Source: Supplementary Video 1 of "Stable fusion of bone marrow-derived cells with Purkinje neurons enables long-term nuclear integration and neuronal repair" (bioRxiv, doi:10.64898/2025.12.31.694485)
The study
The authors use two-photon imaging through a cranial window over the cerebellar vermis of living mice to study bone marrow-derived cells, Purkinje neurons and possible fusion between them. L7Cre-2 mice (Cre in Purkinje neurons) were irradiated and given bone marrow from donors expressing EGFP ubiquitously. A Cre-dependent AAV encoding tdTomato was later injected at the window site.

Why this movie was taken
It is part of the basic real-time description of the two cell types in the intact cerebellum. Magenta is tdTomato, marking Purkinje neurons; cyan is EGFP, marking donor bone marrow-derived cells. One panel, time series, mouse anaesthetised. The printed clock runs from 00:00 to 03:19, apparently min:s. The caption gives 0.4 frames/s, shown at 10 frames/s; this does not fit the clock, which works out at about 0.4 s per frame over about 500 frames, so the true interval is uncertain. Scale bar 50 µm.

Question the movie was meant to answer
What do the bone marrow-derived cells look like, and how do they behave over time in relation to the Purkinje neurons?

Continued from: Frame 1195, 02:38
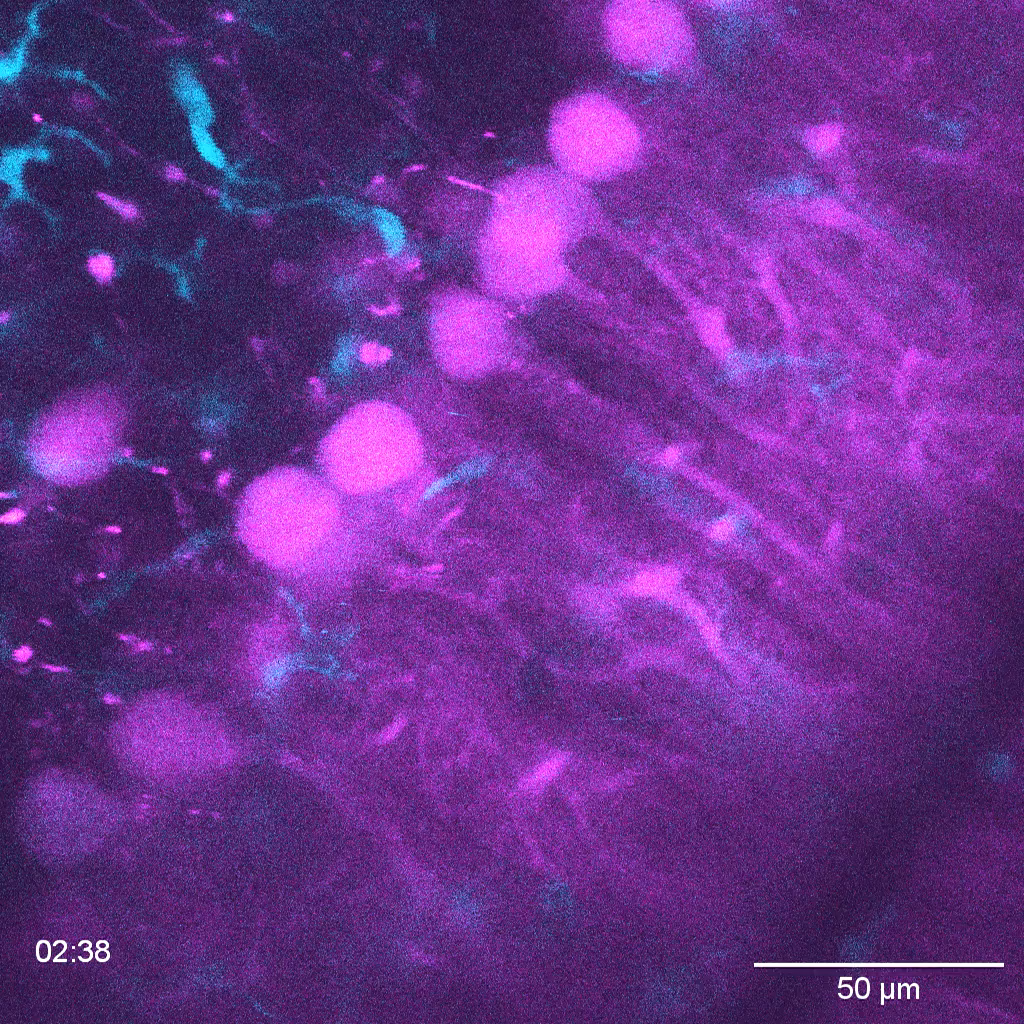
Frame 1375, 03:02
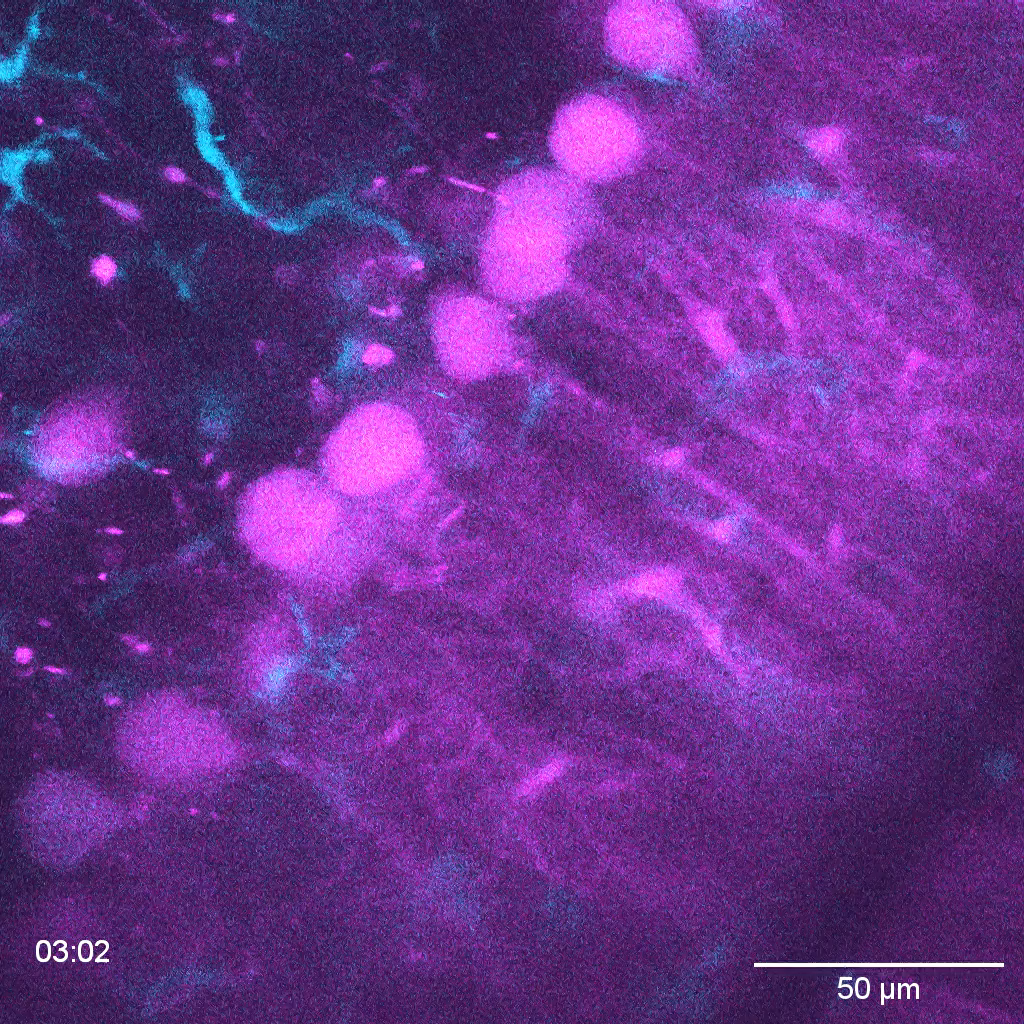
The granule-layer EGFP body gives up its position at the bend and apparently reverses. It rounds up by 02:42, then becomes a broad, dim patch that backs off about 18 µm along the slender process, most of it before 02:52, while EGFP streaks cross it at 02:46, as fast blood flow would. Crawling with or against flow is known for patrolling monocytes (PMC5742122), but this cell could instead have shifted partly out of plane. The upper rod, nearly fixed since the two bodies separated, thins and lengthens about 16 µm into the process by 03:02, where the two meet in this plane. It may be a second cell following the same track.

The cell that slid past the paired Purkinje somata continues about 18 µm, hooking toward the molecular-layer side of the dimmer soma and becoming faint and irregular. It passes close to where the earlier cell left that soma, so the two may share a route, but almost no dashes fall on it and nothing shows it to be a perfused capillary. A dim patch remains behind, perhaps its tail or another cell. The branched cells stay in place, and no Purkinje soma fills with EGFP.

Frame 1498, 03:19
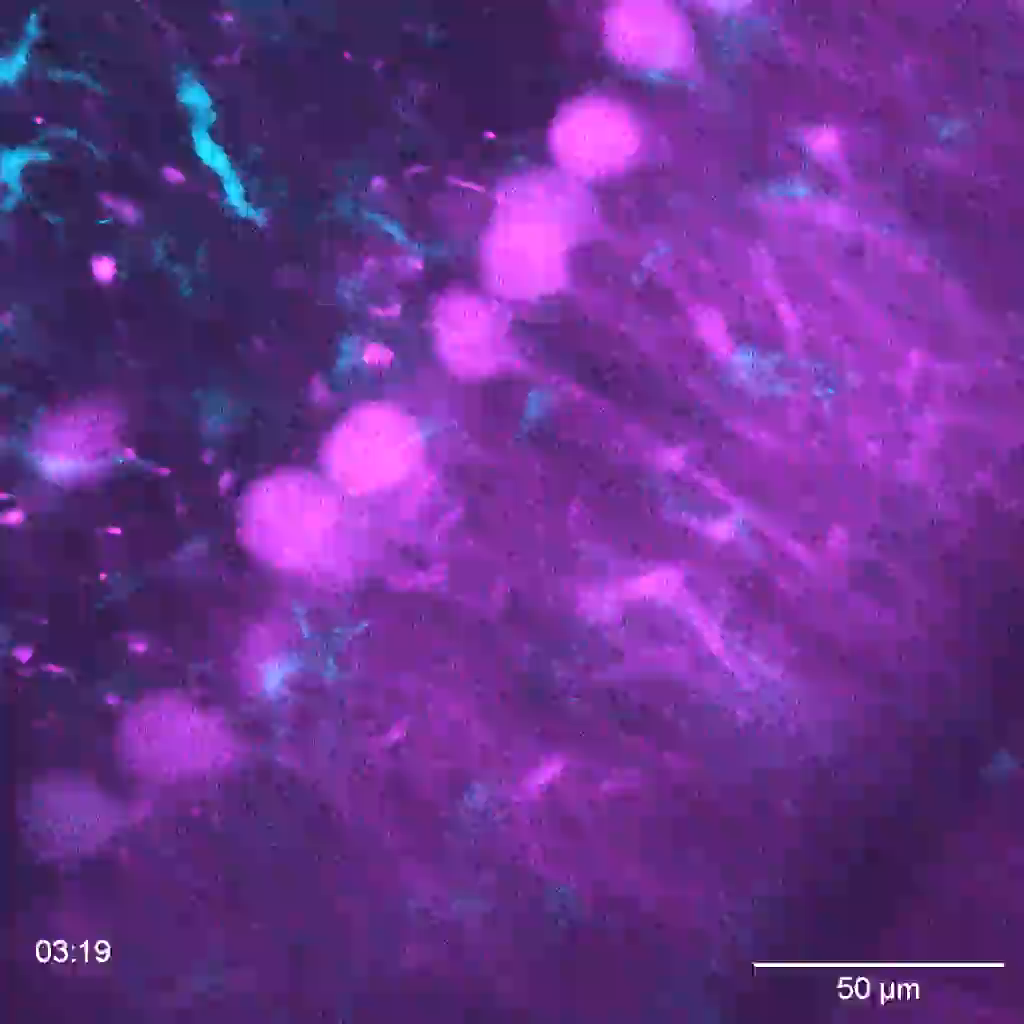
The EGFP rod in the granule layer turns out to be probing the track rather than following it. Its front creeps a few µm farther along the slender process by 03:05, then withdraws about 7 µm, mostly between 03:08 and 03:12, while its upper end stays anchored. The body thickens and straightens as the link to the dim process breaks, so my idea of a second cell migrating along that route is weakened. Extension and retraction from a fixed rear suggests actin-driven exploration, probably by a cell on or in a vessel, though a brief meeting with the returning cell, or a shift in depth, could contribute.

The mobile cell beside the dimmer Purkinje soma slows, changing between compact and tailed shapes with little net travel. In the molecular layer, an arched EGFP structure becomes a more compact, irregular patch, perhaps by process remodelling. The branched cells remain in place.

Over the recording, marrow-derived cells include settled, microglia-like members and mobile, amoeboid ones. Both approach Purkinje neurons, but no soma fills with EGFP, so proximity did not lead to visible fusion here.

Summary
Purkinje neurons form a stable layer between the granule and molecular layers, while EGFP cells derived from the donor marrow occupy the tissue around them. Some are settled and branched, probably microglia-like macrophages that survey through their processes. Others are compact and amoeboid, probably leukocytes or macrophages. A third group flashes past in one or a few scans, as blood-borne cells would.

In the granule layer, one cell slides past a tdTomato profile by 00:13 and stalls beside a branched cell by 00:38. A second, sausage-shaped cell squeezes past it and up the branched cell's arm between 00:41 and 00:48. EGFP bodies later move in steps along a slender process, one holding at its bend at 02:38 before backing off, and a rod extends and retracts by 03:19.

At the Purkinje layer, a cell separates from a settled neighbour by 00:38, crosses a dimmer soma from 01:03 to 01:28, and leaves by 01:54. Another moves away from below the paired somata by 02:38, then passes toward the same dimmer neuron by 03:02.

The neurons show no visible response. One soma dims by about a fifth while another brightens, as slow focal drift would cause.

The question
The movie answers this partly. It clearly shows that EGFP cells differ in form and behaviour: branched cells hold position (00:00 to 03:19), whereas compact cells fork, round up, pause and crawl (00:38, 01:54, 02:38). Mobile cells come close to Purkinje neurons, and one passes across or beside a soma (01:03 to 01:54) without EGFP spreading through it, so no fusion is visible.

A single plane cannot separate contact from overlap in depth, and without a vessel marker I cannot say which cells are intravascular. EGFP alone does not give cell identity. Speeds are uncertain because the clock and caption disagree; the caption's slower rate gives about 15 µm/min for the first crawler, more plausible for a leukocyte than the clock's 90 µm/min. So short a recording cannot exclude rare fusion.

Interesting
The brief EGFP flashes add up to narrow, curved, continuous tracks, which I take to be perfused capillaries. The granule-layer process lies on one: cells mould to it in passing (00:41, 01:00, 01:13, 02:28) while another crawls, holds and reverses there, like a patrolling monocyte. I am fairly confident. The cells that pass the Purkinje somata instead follow paths with almost no flashes, so they may be crawling through tissue, or plugging a capillary. My confidence there is low. A plasma dye, fast volume imaging and LFA-1 blockade, which detaches patrolling monocytes in other tissues (PMC5742122), would test both.

A settled EGFP cell stays beside the same tdTomato profile near the Purkinje layer throughout (00:00 to 03:19), even after its mobile neighbour leaves. It may be tending a swollen or injured axon, but flashes beside it also suggest a capillary. My confidence is low, since chance proximity is possible. Tracing the profile, staining for IBA1 and lysosomal CD68, and electron microscopy would help.

The isolated Purkinje soma on the granule-layer side carries an EGFP rim at its lower margin from the start. It stands out more from 01:54 mainly because the soma's tdTomato dims, probably through drift in depth, while the rim does not. This could be a microglial process along the membrane. I am fairly sure of the overlap, unsure of contact. Image stacks over days would show whether it persists, and whether EGFP ever enters the soma.

